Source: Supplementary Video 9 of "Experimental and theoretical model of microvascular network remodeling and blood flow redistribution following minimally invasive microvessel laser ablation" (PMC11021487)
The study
The authors use a multiphoton laser to interrupt selected arteries and veins in the skin of living mice carrying a dorsal skinfold window chamber, then follow vessel diameter, connections and blood flow for up to 30 days.

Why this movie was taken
It is one of a series returning to the same ablation site, Region 3, where an artery and vein pair was cut in the representative mouse (Mouse E). This one is day 20 after ablation. It is a single-panel intravital bright-field view; blood appears red. The mouse carries αSMA-DsRed (smooth muscle) and Tie2-GFP (endothelium), but the legend mentions no fluorescence for this movie. V marks vein, A marks artery; yellow arrowheads point to the upper and lower artery segments. Brown material is scar marking the ablated area. The field of view differs between the first and last frames. Frame interval and scale are not stated.

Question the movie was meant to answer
At this time point, what do the vessels around the ablation site look like, and is blood moving in each of them, and in which direction?

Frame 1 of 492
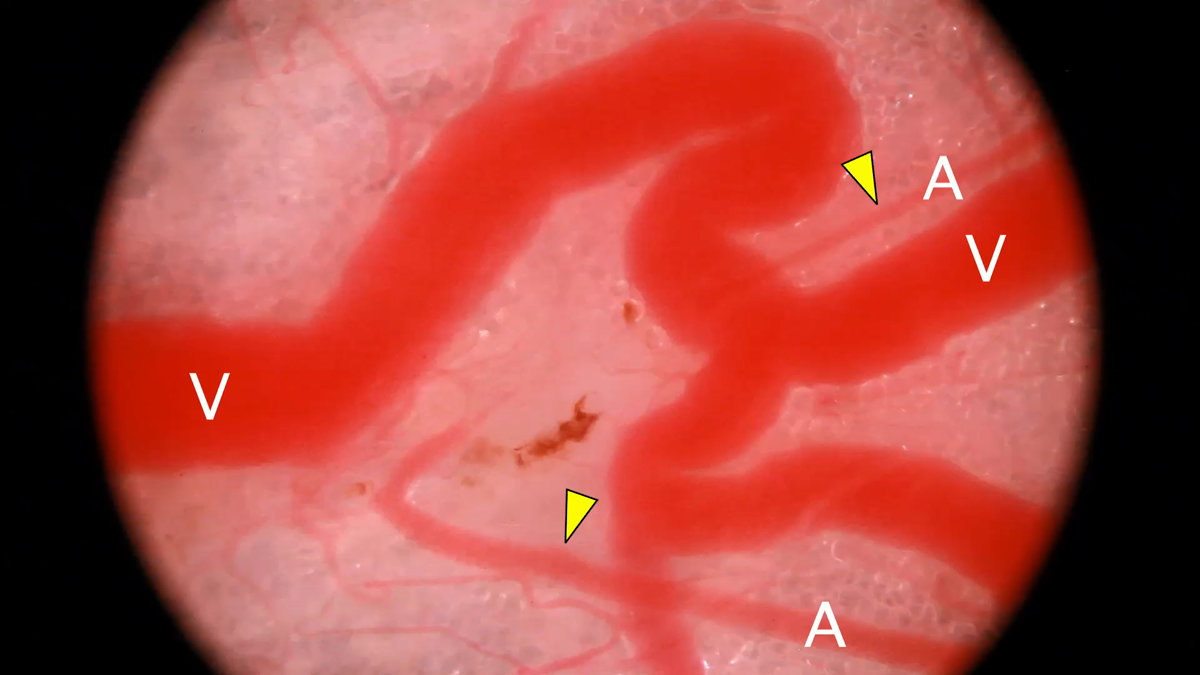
This is the microcirculation of living mouse skin twenty days after a laser cut an artery and vein pair, and the question is how the network has rerouted blood. Arteries, wrapped in smooth muscle, feed capillaries under pressure, while thin-walled, wider veins collect the blood at low pressure. When a path is cut, flow shifts into neighbouring connections. In other vascular beds, endothelium senses the raised shear there and drives outward remodeling, while poorly perfused segments narrow or regress.

Haemoglobin supplies the contrast, so every red lumen holds red cells. The venous side is again a continuous wide channel: it detours around the scarred ablation area through a hairpin and S-shaped bend, then joins the two venous limbs on the far side. Such tortuosity suggests a collateral that enlarged and lengthened under extra flow, though this frame alone cannot show its origin. The arterial side looks less restored. The upper artery is a slender vessel that is lost to view at the vein, and the lower one crosses a venous branch, hooks beside the scar and fades, with no obvious direct link between them. Fine branches near the lower artery may give it outflow. Filled lumens do not prove perfusion; moving blood must show speed and direction.

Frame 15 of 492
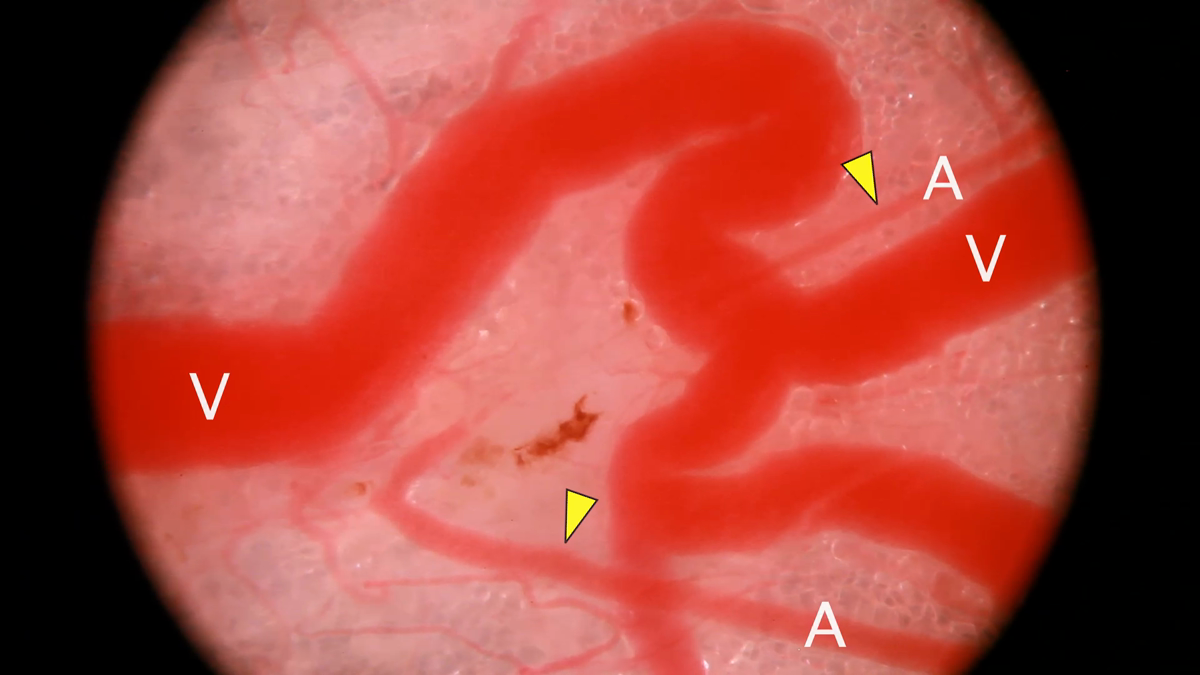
Blood is already moving, and the network that carries it holds its calibre and layout: the venous detour, its branches and both artery segments show no measurable dilation, constriction or new connection. That fits remodeling, which takes days as endothelium and smooth muscle rebuild the wall, so this recording is a snapshot of the day-20 state.

Fine red cell texture drifts along several vessels. In the lower artery it travels from the field edge toward the hook beside the scar, so this cut segment is perfused rather than holding stagnant blood. In the upper far-side venous limb it moves toward the bend, and a pale vessel joining the outer edge of the detour carries blood into it, as a tributary venule would. The dense cores of the veins stay featureless, so their texture is readable only near the walls, where the blood path is thinner.

The lower venous limb keeps a pale oblique line, possibly a boundary between streams or an overlapping vessel edge. Fine vessels between the scar and the veins are candidate links across the wound, but no artery-to-artery connection is visible.

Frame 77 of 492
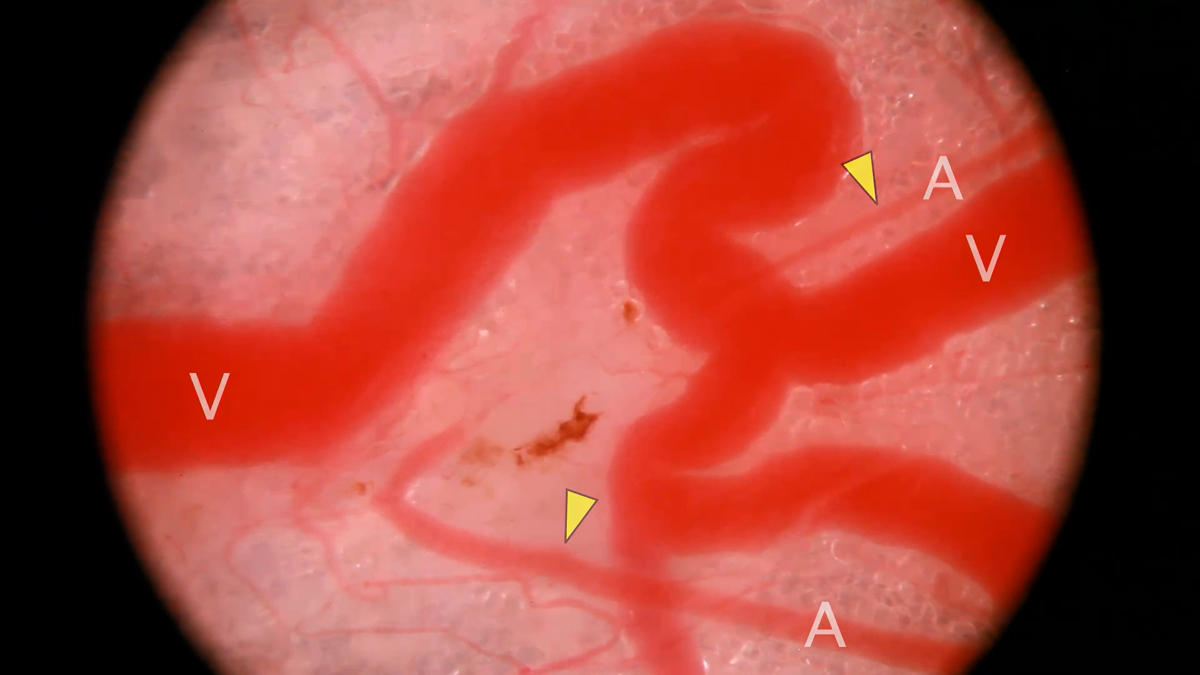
The main vessels stay in a steady state with blood flowing through them: the venous detour, both far-side limbs and the two artery segments keep their calibre and filling, and no vasomotion is visible. Arteriolar smooth muscle could change diameter within seconds, so this constancy suggests stable tone over the interval, although its length is unknown. Red cell texture in the lower artery keeps travelling toward the hook. A slender vessel along the scar-facing margin of the near-side vein carries cells away from the wound, in the direction of the near-side vein's outflow, so it probably drains the healing tissue.

The upper artery can be faintly traced onto the venous bend, so it probably crosses the vein rather than ending at its edge, but its course beyond is hidden.

In the capillary bed between the two far-side venous limbs, a very fine, straight vessel shows more clearly than before. Capillaries carry red cells in single file, with plasma gaps, so a passing train of cells could make it visible. A small focus change could do the same.

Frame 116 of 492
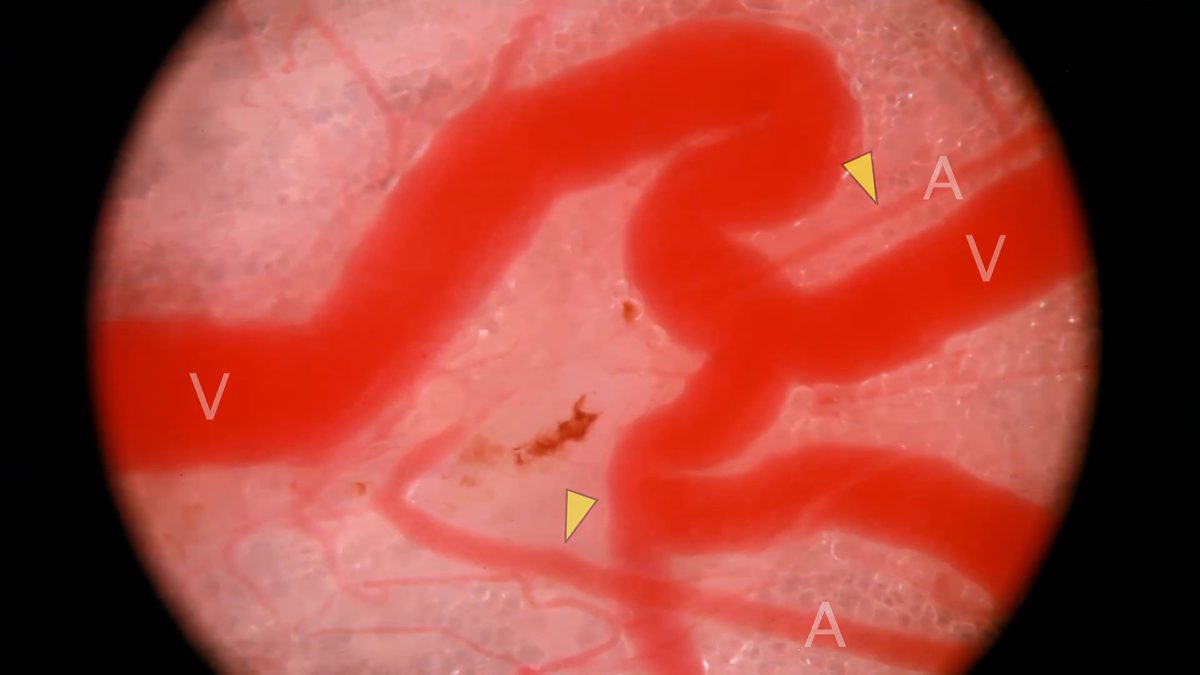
The day-20 network stays in steady state while it carries flow: the venous detour, the two far-side limbs and both artery segments keep their width and filling, with no sign of vasomotion, spasm or a newly opened branch. Red cell texture keeps moving down the lower artery toward the scar, and in the upper artery faint texture moves the same way relative to the cut, from the field edge to the venous bend. Both cut segments are therefore fed from their far ends. In the two far-side venous limbs blood runs toward the bend.

The pale oblique line in the lower venous limb stays in place while blood moves past it. A passing plasma gap would have been carried along, so the line is either a fixed vessel edge or fold, or a stable boundary between streams.

The upper artery's faint track across the venous bend persists, which supports a crossing rather than a blunt end. The lower artery's hook seems to taper into a very fine strand beside the scar, possibly a small outflow vessel. The rounded, packed cells flanking the vessels are probably subcutaneous adipocytes, tissue this bed would supply.

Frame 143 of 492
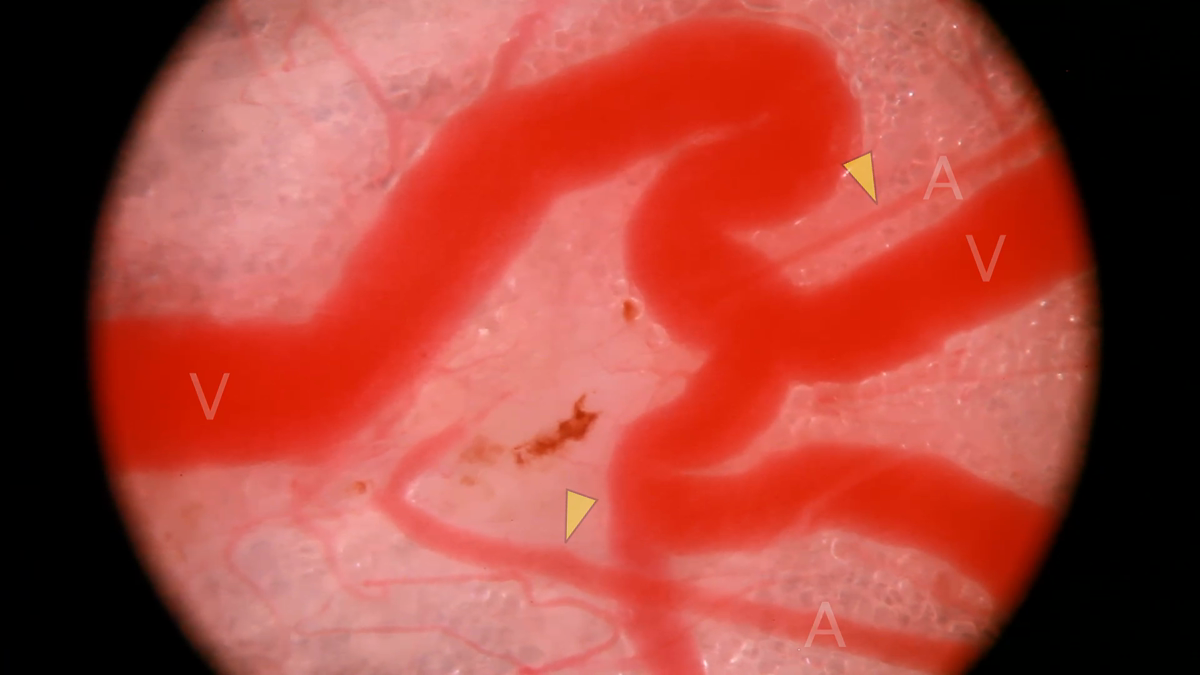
Flow continues through an unchanged network. The venous detour, both far-side limbs and the two artery segments kept their calibre, course and filling, so neither arterial smooth muscle tone nor venous filling shifted noticeably.

The red cell column in the core of the near-side vein looks uniform, but along its margins fine texture streams away from the detour and out of the field. The uniform core is therefore a limit of optical density, not stasis. Blood in the lower artery keeps running toward the hook, advancing about one vessel width every six or seven frames, and the vessel along the scar-facing vein margin keeps carrying cells away from the wound.

The upper artery's track onto the venous bend and the fine strands between the scar and the detour are slightly crisper, most likely through focus. An artery-to-artery bridge is still not visible, so the lower artery's blood probably leaves through small vessels near its end.

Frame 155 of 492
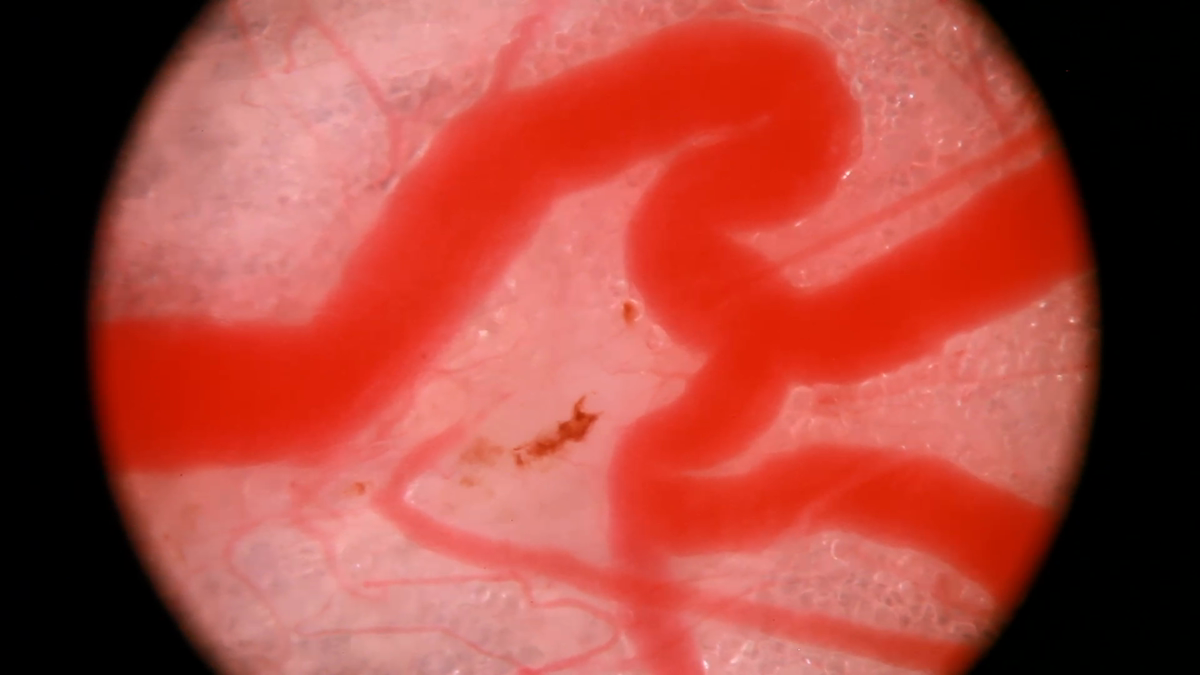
The network held steady again: the venous detour, both far-side limbs and the two artery segments kept their calibre and filling, with no vasomotion. The annotations are gone, which uncovers tissue without altering the biology. Blood in the lower artery still heads for the hook, although the interval is short and the motion is harder to follow than before.

The upper artery can now be followed without interruption from the field edge to the venous bend. Near the field edge it has a fainter companion line on the side away from the venous limb, with a paler strip between them. Closer to the bend only the stronger line remains distinct. Red cells normally concentrate along a vessel's axis and leave plasma at the wall, so a single perfused lumen would not be expected to look palest at its centre. The pair could be the artery with a slender companion vessel, or its branch, although a wall or focus effect could look similar. Either way, this arterial path stays much narrower than the vein. The lower artery keeps its hook, and no bridge between the arteries is visible.

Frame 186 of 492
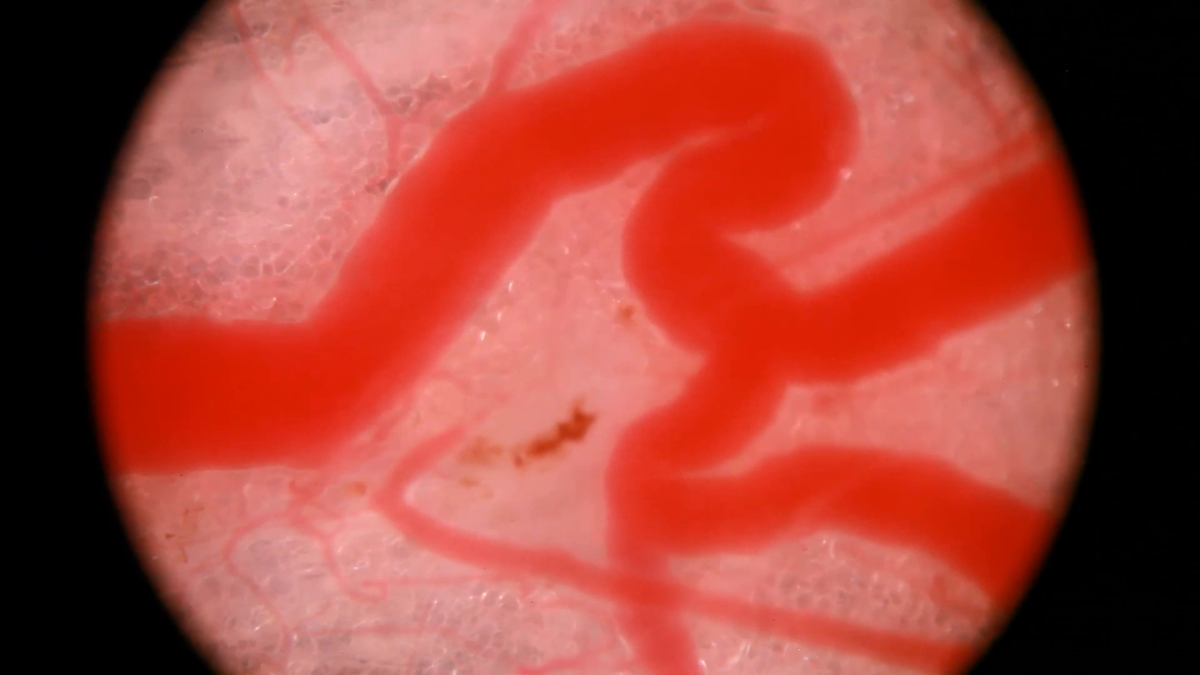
The vessels hold their calibre, connections and flow, and what changes is the depth in focus, which shows that this network is layered. As adipocytes beside the near-side vein sharpen, the scar, the upper artery's track over the venous bend and several fine vessels below the lower artery all soften. Other small vessels become clearer, including a curled one near the artery's hook and one beyond the near-side vein. Vessels fading and appearing together at separate sites fit a focal shift better than capillaries closing and opening.

The artery's track probably lies on the viewer's side of the vein, since dense venous blood would hide a vessel beneath it. That supports a crossing, though not a connection. The fine straight vessel between the far-side venous limbs also fades, which weakens the earlier suggestion that passing red cells made it visible. Through the focus change, red cell texture keeps streaming down the upper artery to the bend and down the lower artery to the hook, so neither segment lost perfusion.

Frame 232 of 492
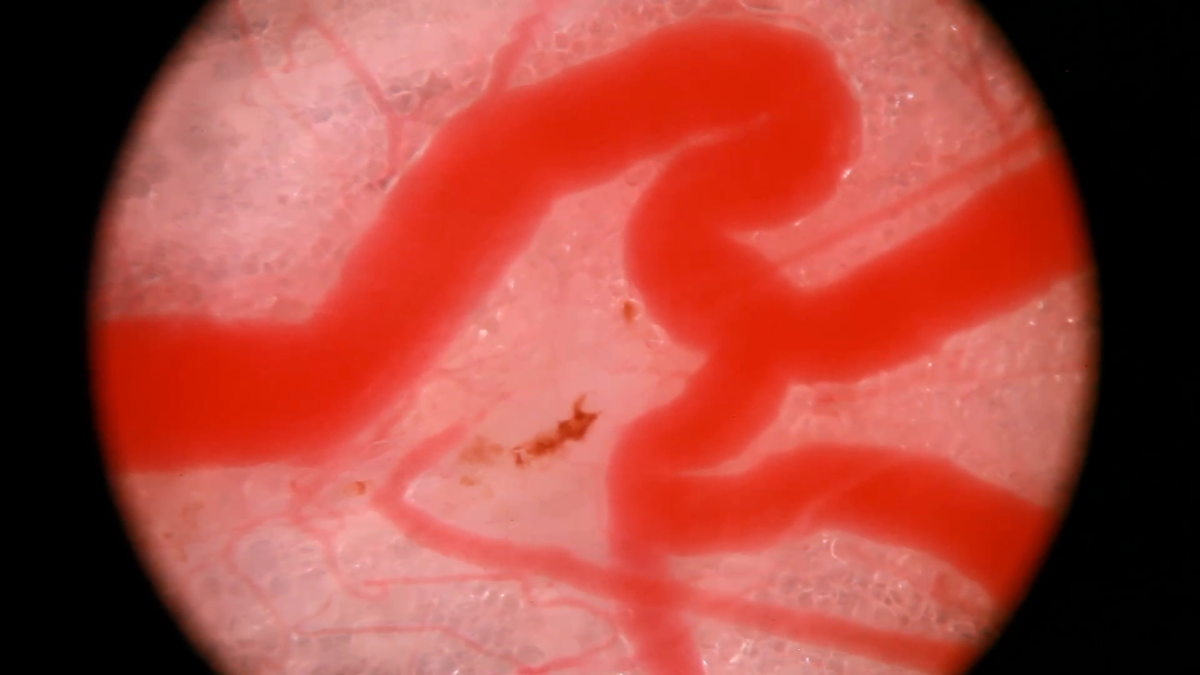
The network stays in steady state while the focus returns to the layer containing the wound and its finest vessels. The scar, the adipocytes below the lower venous limb and the fine vessels under the lower artery sharpen together, as adipocytes beside the near-side vein soften. The straight capillary between the far-side limbs also reappears, so its coming and going reflects depth, not intermittent perfusion.

Below the lower artery, a slender, winding vessel runs roughly parallel to it, and a small loop seems to leave near the artery and curve beside the descending venous branch. These could carry arterial outflow around the wound, though vessels overlapping in depth could look connected.

Blood streams steadily down the main line of the upper artery to the bend. The companion line toward the field edge persists at both depths, which favours a real second structure over a focus artefact. The oblique line in the lower venous limb sharpens in place, favouring a wall fold or vessel edge over a stream boundary. The lower artery keeps delivering blood to its hook without a change of pace.

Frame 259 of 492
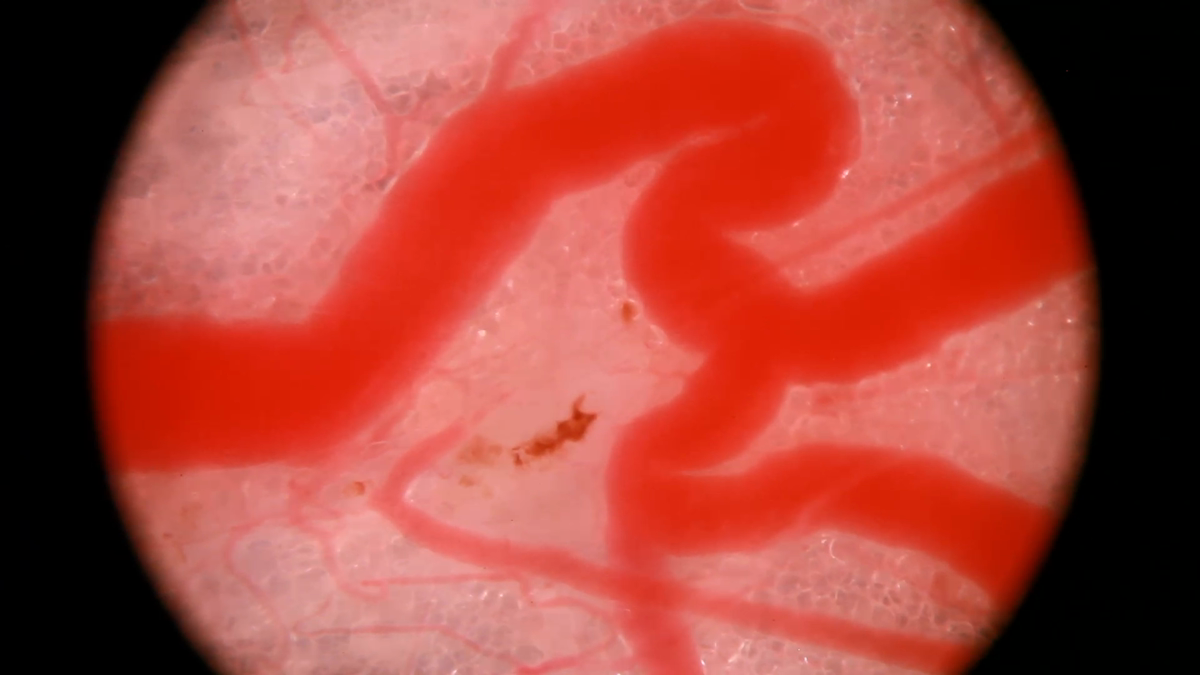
The network carries steady flow without visible change. The venous detour, both far-side limbs and the two artery segments keep their calibre and filling, so there is no sign of a shift in arterial tone or venous volume. Red cell texture in the lower artery runs to the hook at the same pace as before, and the slender vessel on the scar-facing margin of the near-side vein keeps carrying cells away from the wound. Together they show an inflow and a probable small drainage path on the same side of the scar, though no junction between them is visible.

The winding fine vessels between the near-side vein and the lower artery are slightly clearer, and their course can be followed a little further among the adipocytes, most likely through a small focus change. They remain plausible outflow routes for the lower artery.

The faint oblique track over the venous bend is visible again in line with the upper artery, which fits a crossing in front of the vein. No bridge to the lower artery appears.

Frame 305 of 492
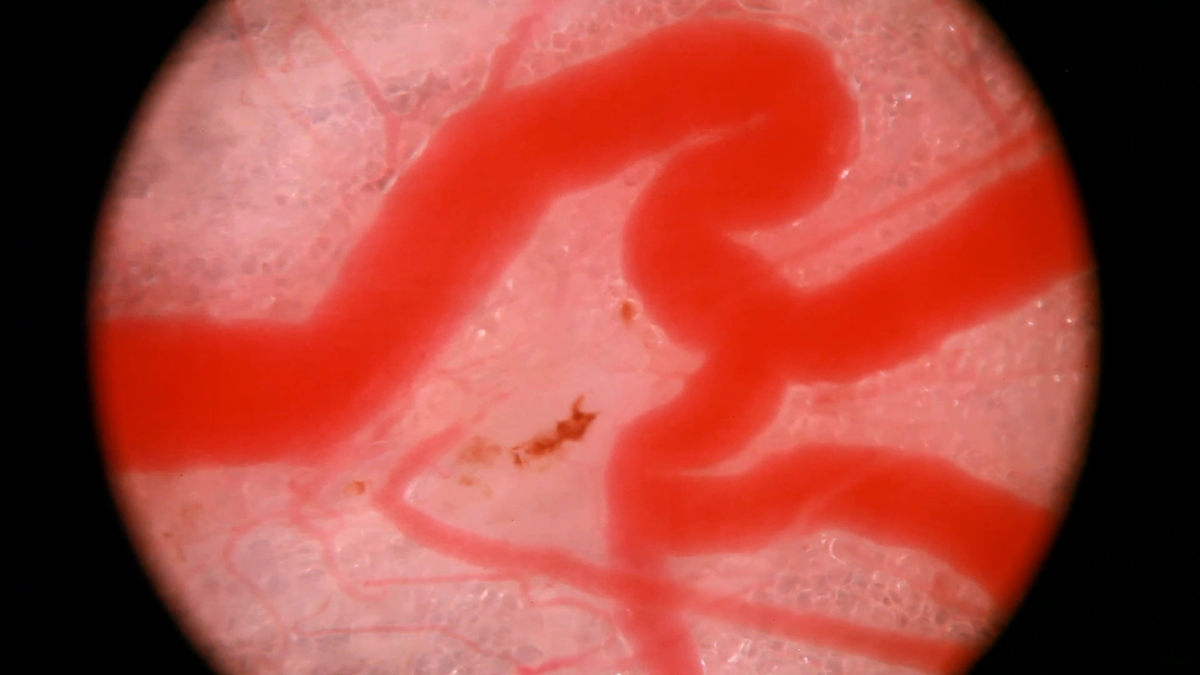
The small vessels beside the lower artery drain toward the near-side vein. One winds from the vein's margin down among the adipocytes, then curls toward the thin, straight vessel running below the artery. Red cell texture creeps along the curl toward the vein, several times slower than blood in the arteries, and very slow movement in the thin straight vessel runs toward the curl. If these segments are truly continuous, they form a capillary and venule route returning blood from the tissue around the lower artery. That would give the artery an outlet without an artery-to-artery bridge, but overlap in depth could mimic the curl's junction, and its last contact with the vein is blurred.

The larger network did not visibly change: the venous detour, both far-side limbs and the two artery segments keep their calibre and filling. No vasomotion stands out, and the lower artery's flow toward the hook stays constant, so the arterial resistance and venous volume that set flow here are probably steady.

